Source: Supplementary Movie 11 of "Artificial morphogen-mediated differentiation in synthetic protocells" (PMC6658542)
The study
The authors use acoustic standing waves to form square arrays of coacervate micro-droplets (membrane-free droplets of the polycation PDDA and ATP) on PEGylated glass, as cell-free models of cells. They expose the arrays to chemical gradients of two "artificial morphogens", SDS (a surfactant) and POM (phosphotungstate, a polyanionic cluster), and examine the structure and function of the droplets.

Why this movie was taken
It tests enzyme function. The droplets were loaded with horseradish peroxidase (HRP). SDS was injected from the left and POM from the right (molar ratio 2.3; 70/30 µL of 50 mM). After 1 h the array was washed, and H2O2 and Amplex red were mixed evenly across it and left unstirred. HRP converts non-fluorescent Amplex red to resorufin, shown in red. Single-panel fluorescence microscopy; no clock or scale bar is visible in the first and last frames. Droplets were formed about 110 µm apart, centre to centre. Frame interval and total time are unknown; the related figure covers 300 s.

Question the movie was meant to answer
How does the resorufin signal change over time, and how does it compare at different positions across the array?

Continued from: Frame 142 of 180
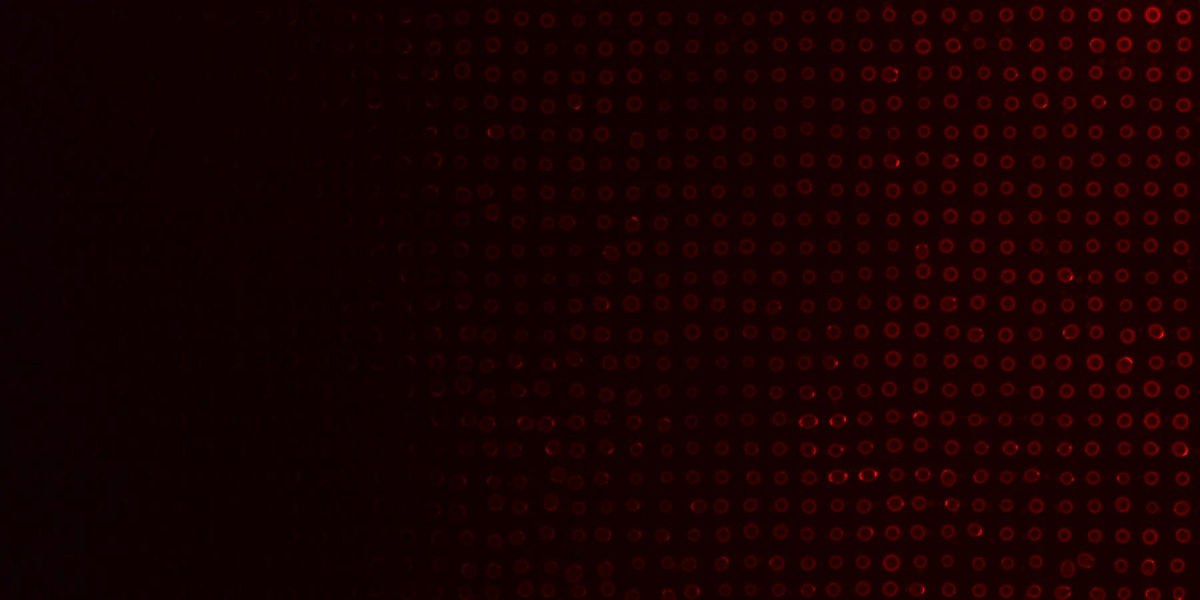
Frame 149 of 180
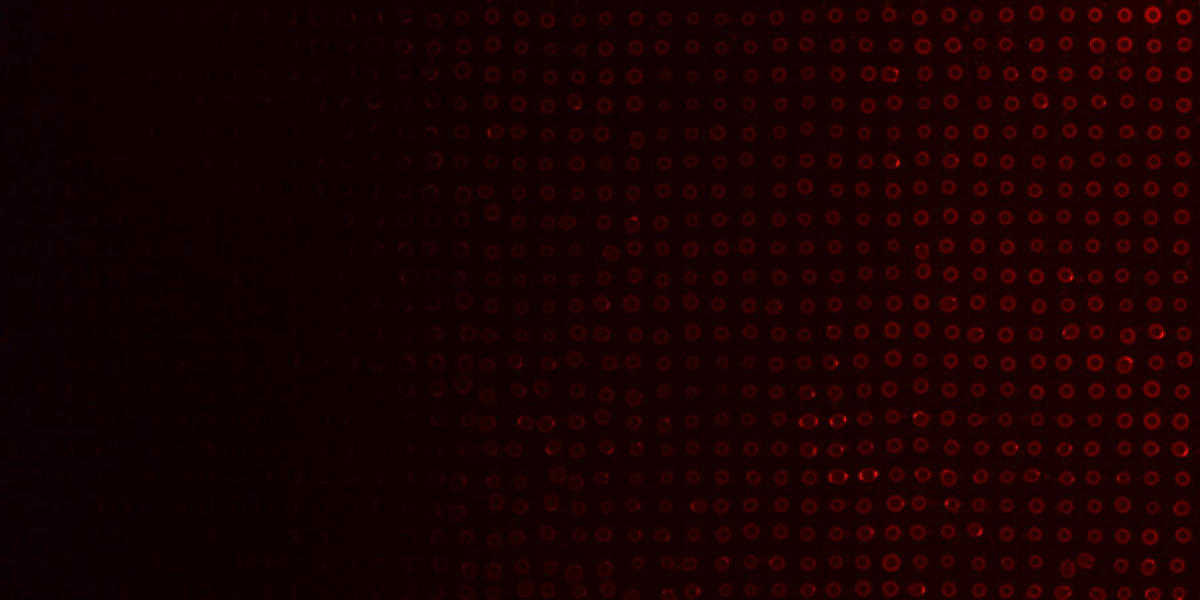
HRP turnover shows no new phase over these seven frames, about 12 s if the movie spans 300 s. Protocells toward the POM source gain about 6%, close to the preceding rate, and keep their rank and rim-weighted resorufin signal. The medium between them rises by a similar fraction, and the faint arcs beyond the SDS-facing edge persist. Nearest the SDS source, droplet signal remains at the limit of detection.

What stays constant is informative. Bright crescents keep the same position and orientation on individual protocells, so these neither rotate nor visibly remodel. The protocells are roughly 55 to 60 µm across, judged against the 110 µm spacing, and free resorufin in water would even out across that distance within several seconds. The crescents are therefore probably a thicker part of the coacervate layer that binds product or holds more HRP, rather than passing pools of dye. Their shape matches the one-sided coacervate of the balloon-shaped protocells in the companion bright-field movie, though slow diffusion within dense material could also preserve them.

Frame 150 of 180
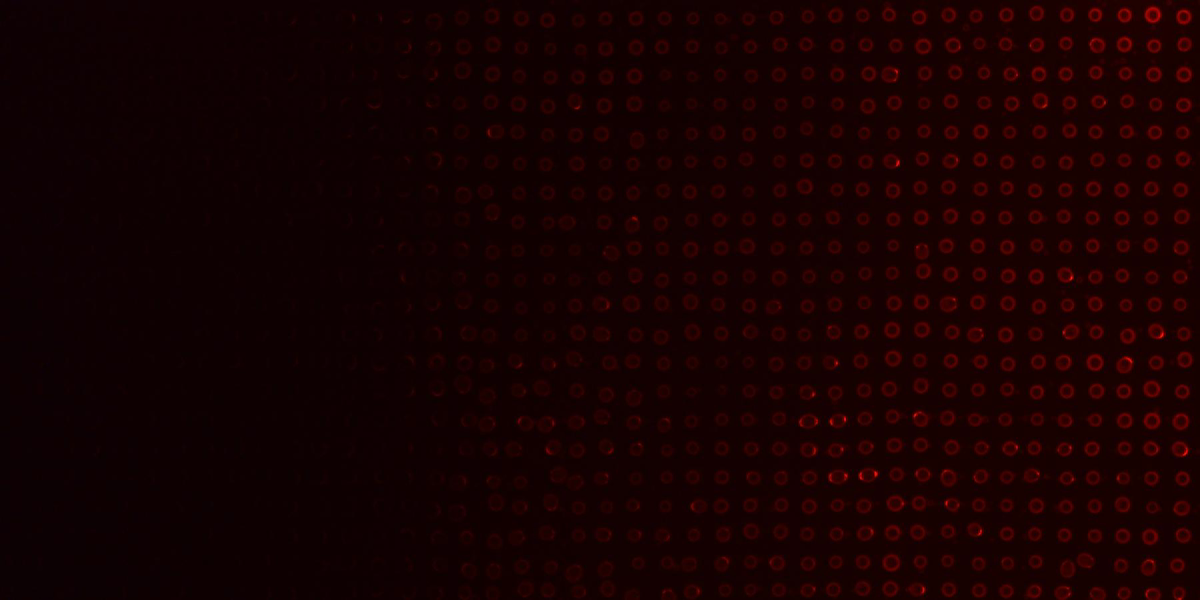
HRP activity shows no real change over this single frame, about 1.7 s if the movie spans 300 s. All protocells dim together by about 4 to 5% and the medium by about 6% around the POM end. A drop shared by strong and weak protocells is an encoding refresh rather than loss of product or bleaching. Droplets toward the POM source keep their rank, rims and fixed crescents.

The steady pattern does show variation within the gradient. Close neighbours, which should have met almost the same SDS and POM, differ in brightness: across the visible array, smaller protocells are dimmer than larger ones at the same position along the gradient, by roughly a fifth for the smallest tenth. Droplet volume, and so HRP load, probably adds local scatter to the effect of position. A wide-field image also collects light through a deeper shell in larger droplets, so the difference need not mean a different activity per volume. The crescents do not go with consistently fuller centres, so they show uneven material around the rim rather than a failure to hollow out.

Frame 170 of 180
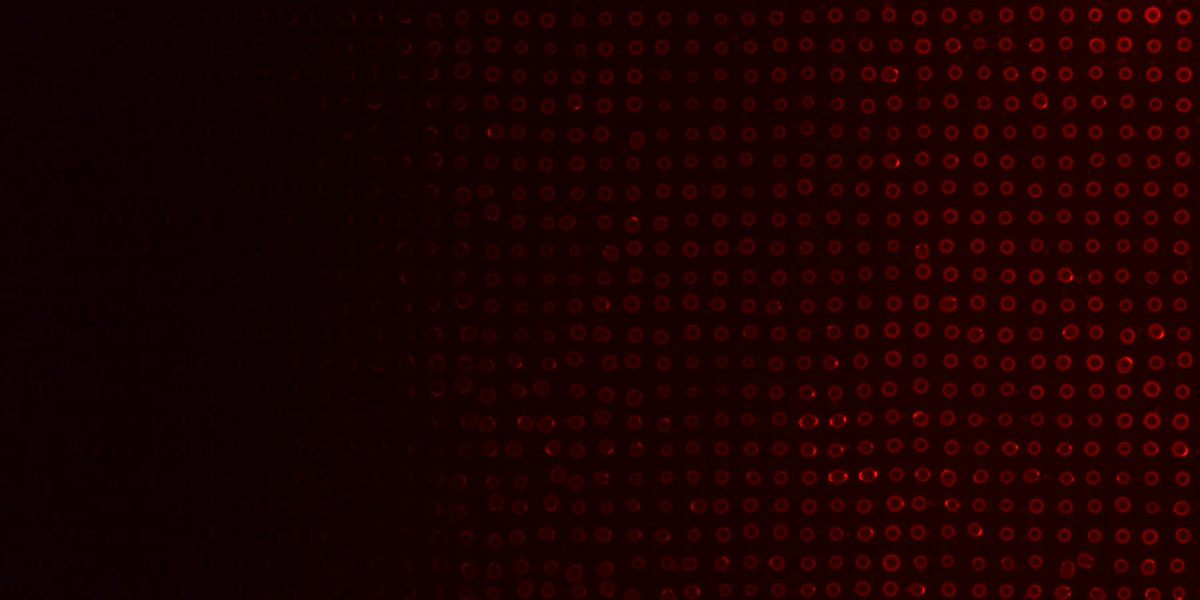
HRP is still forming resorufin at an undiminished rate late in the assay. Over about 33 s (if the movie spans 300 s), droplets toward the POM source gain about 17%, mid-array droplets 20 to 23%, and the dim columns beyond the SDS-facing edge about a third. The dim protocells grow slightly faster in proportion but add far less product, so the absolute gap still widens and rank holds. No protocell in the main array fades, so there is no sign of HRP destroying resorufin, which peroxidase is known to oxidise further (PMC7954804).

Beyond the SDS-facing edge, more incomplete rings and arcs, in line with the rows, rise out of the background many columns toward the SDS source. This extends the decline to very low values: residual protocells there hold a little active HRP or product. At the SDS end their signal is only about 2% of that at the POM end.

The medium between POM-side droplets brightens by about a fifth, but hardly at the SDS end, which supports leakage from active protocells, although out-of-focus glow could contribute.

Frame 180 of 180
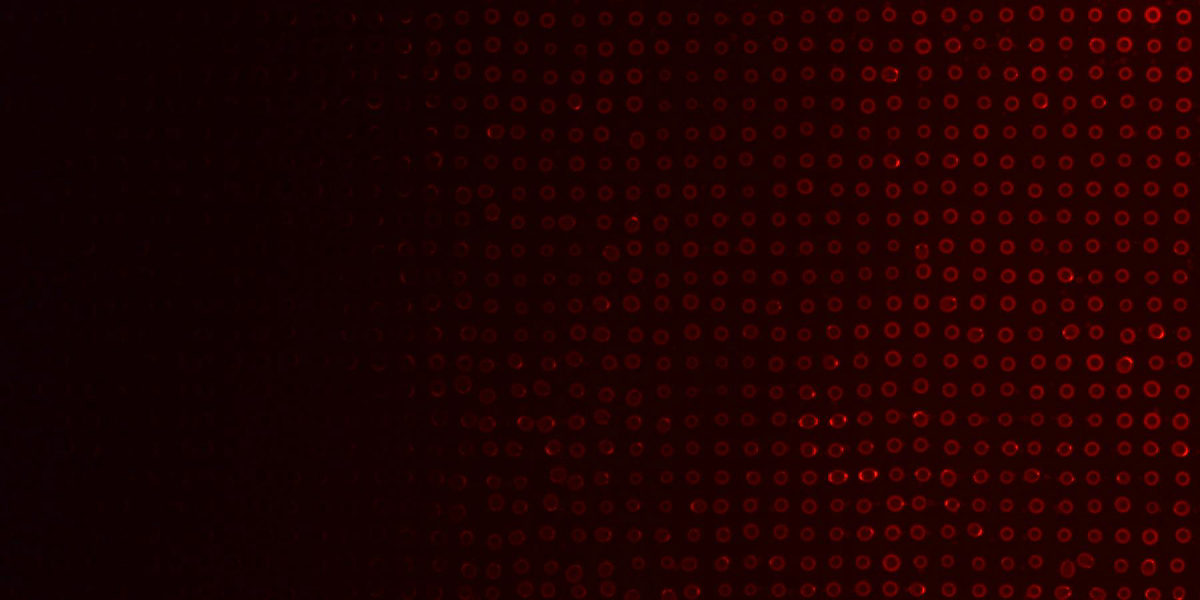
HRP is still working as the movie ends. Over about 17 s (if the movie spans 300 s), resorufin rises by about a tenth across the whole visible array, in POM-side and mid-array protocells alike, so there is no sign of a plateau. Rims and fixed crescents persist.

On the SDS side, faint marks in line with the array rows extend most of the way toward the source, often as arcs or partial rings. Their regular placement shows that protocells or surface-bound remnants are still there with traces of product; compression makes individual marks unreliable.

Across the movie, resorufin rose gradually and kept a graded order: highest toward POM, about a third of that through mid-array, a few per cent beyond the SDS-facing edge and about 2% near SDS. Since substrate was supplied evenly, this probably reflects how much active HRP and product each protocell retained after morphogen exposure. Uneven illumination cannot be the whole cause, because droplets also lose contrast against their own surrounding medium toward SDS. SDS could have removed enzyme with the coacervate, denatured it or weakened retention; fluorescence cannot separate these.

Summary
The protocells are PDDA/ATP coacervate droplets carrying HRP, which uses H2O2 to turn Amplex red into fluorescent resorufin. Their signal therefore reports product made and retained. Prior exposure to POM and SDS from opposite sides probably set that capacity by altering droplet structure and HRP content or activity; this movie shows only the outcome. In the companion bright-field movie of the same gradient, protocells nearest SDS become large pale vesicles, those in the middle balloon-shaped with a coacervate crescent, and those nearest POM round thick-walled vesicles.

Times assume 180 frames span 300 s. The field starts dark. Faint rows appear by frame 10 (about 15 s), and by frame 27 (about 45 s) droplets are discernible from the POM end through mid-array, already in their final order. All zones then brighten together, with no burst, visible remodelling or plateau; the last ten frames still add about 10%. Faint arcs appear progressively beyond the SDS-facing edge, and by the end most of the way to the SDS source. The medium also rises, ending about twice as bright at the POM end as at the SDS end, probably through leakage plus some general background. Shared jumps at frames 81 and 102 and a shared drop at frame 150 are video encoding, as were the early fast-moving haze boundaries, so none is evidence for freed HRP.

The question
Resorufin rises nearly linearly after a slow start, fastest near the POM source. At frame 180, mid-array droplets carry roughly a third to nearly a half of the POM-end signal, the columns just beyond the SDS-facing edge about 7%, and the SDS end about 2%. Within the visible array these proportions change little from frame 27 on, so the absolute gap widens while rank holds. The decline is not even: signal falls from the POM end to a nearly level stretch in mid-array, then drops steeply over three or four columns at the SDS-facing edge. This resembles zones more than a smooth gradient.

The movie answers the comparison by position clearly. It answers only partly for rates, because the time base is uncertain and the video compressed. Illumination cannot be the whole cause, since droplet contrast against the local medium also falls toward SDS. In related work, HRP-loaded arrays exposed to a phosphotungstate gradient alone showed no pattern in output (PMC6941959), which points to SDS as the likely cause here. The movie cannot separate HRP loss, inactivation and poor product retention.

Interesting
1. Some droplets carry fixed crescents. Single crescents resemble the one-sided coacervate of balloon-shaped protocells in the companion movie. A few near the POM side are stretched along the row, with bright spots at both ends (frames 101 to 180). In the companion movie, threads of material link droplets along some rows, so these spots may be where such threads join, rather than an effect of the gradient. The spots are clear; their cause is uncertain. Imaging labelled HRP and PDDA after rotating the gradient relative to the array would test this.

2. A few droplets sit off the lattice and look oval and evenly filled, including a close pair near the POM side (frame 180). They resemble the tilted, displaced balloon-shaped protocells of the companion movie. I am moderately sure of this; z-stacks would decide.

3. Smaller protocells are dimmer than larger ones at the same position (rank correlation about 0.5 once the trend along the gradient is removed; the smallest tenth are about 20% below expectation). HRP load probably scales with volume, but a deeper light path through larger droplets or a different response to the morphogens could also contribute. Confocal rates plotted against diameter and labelled-HRP content within single columns would separate these.

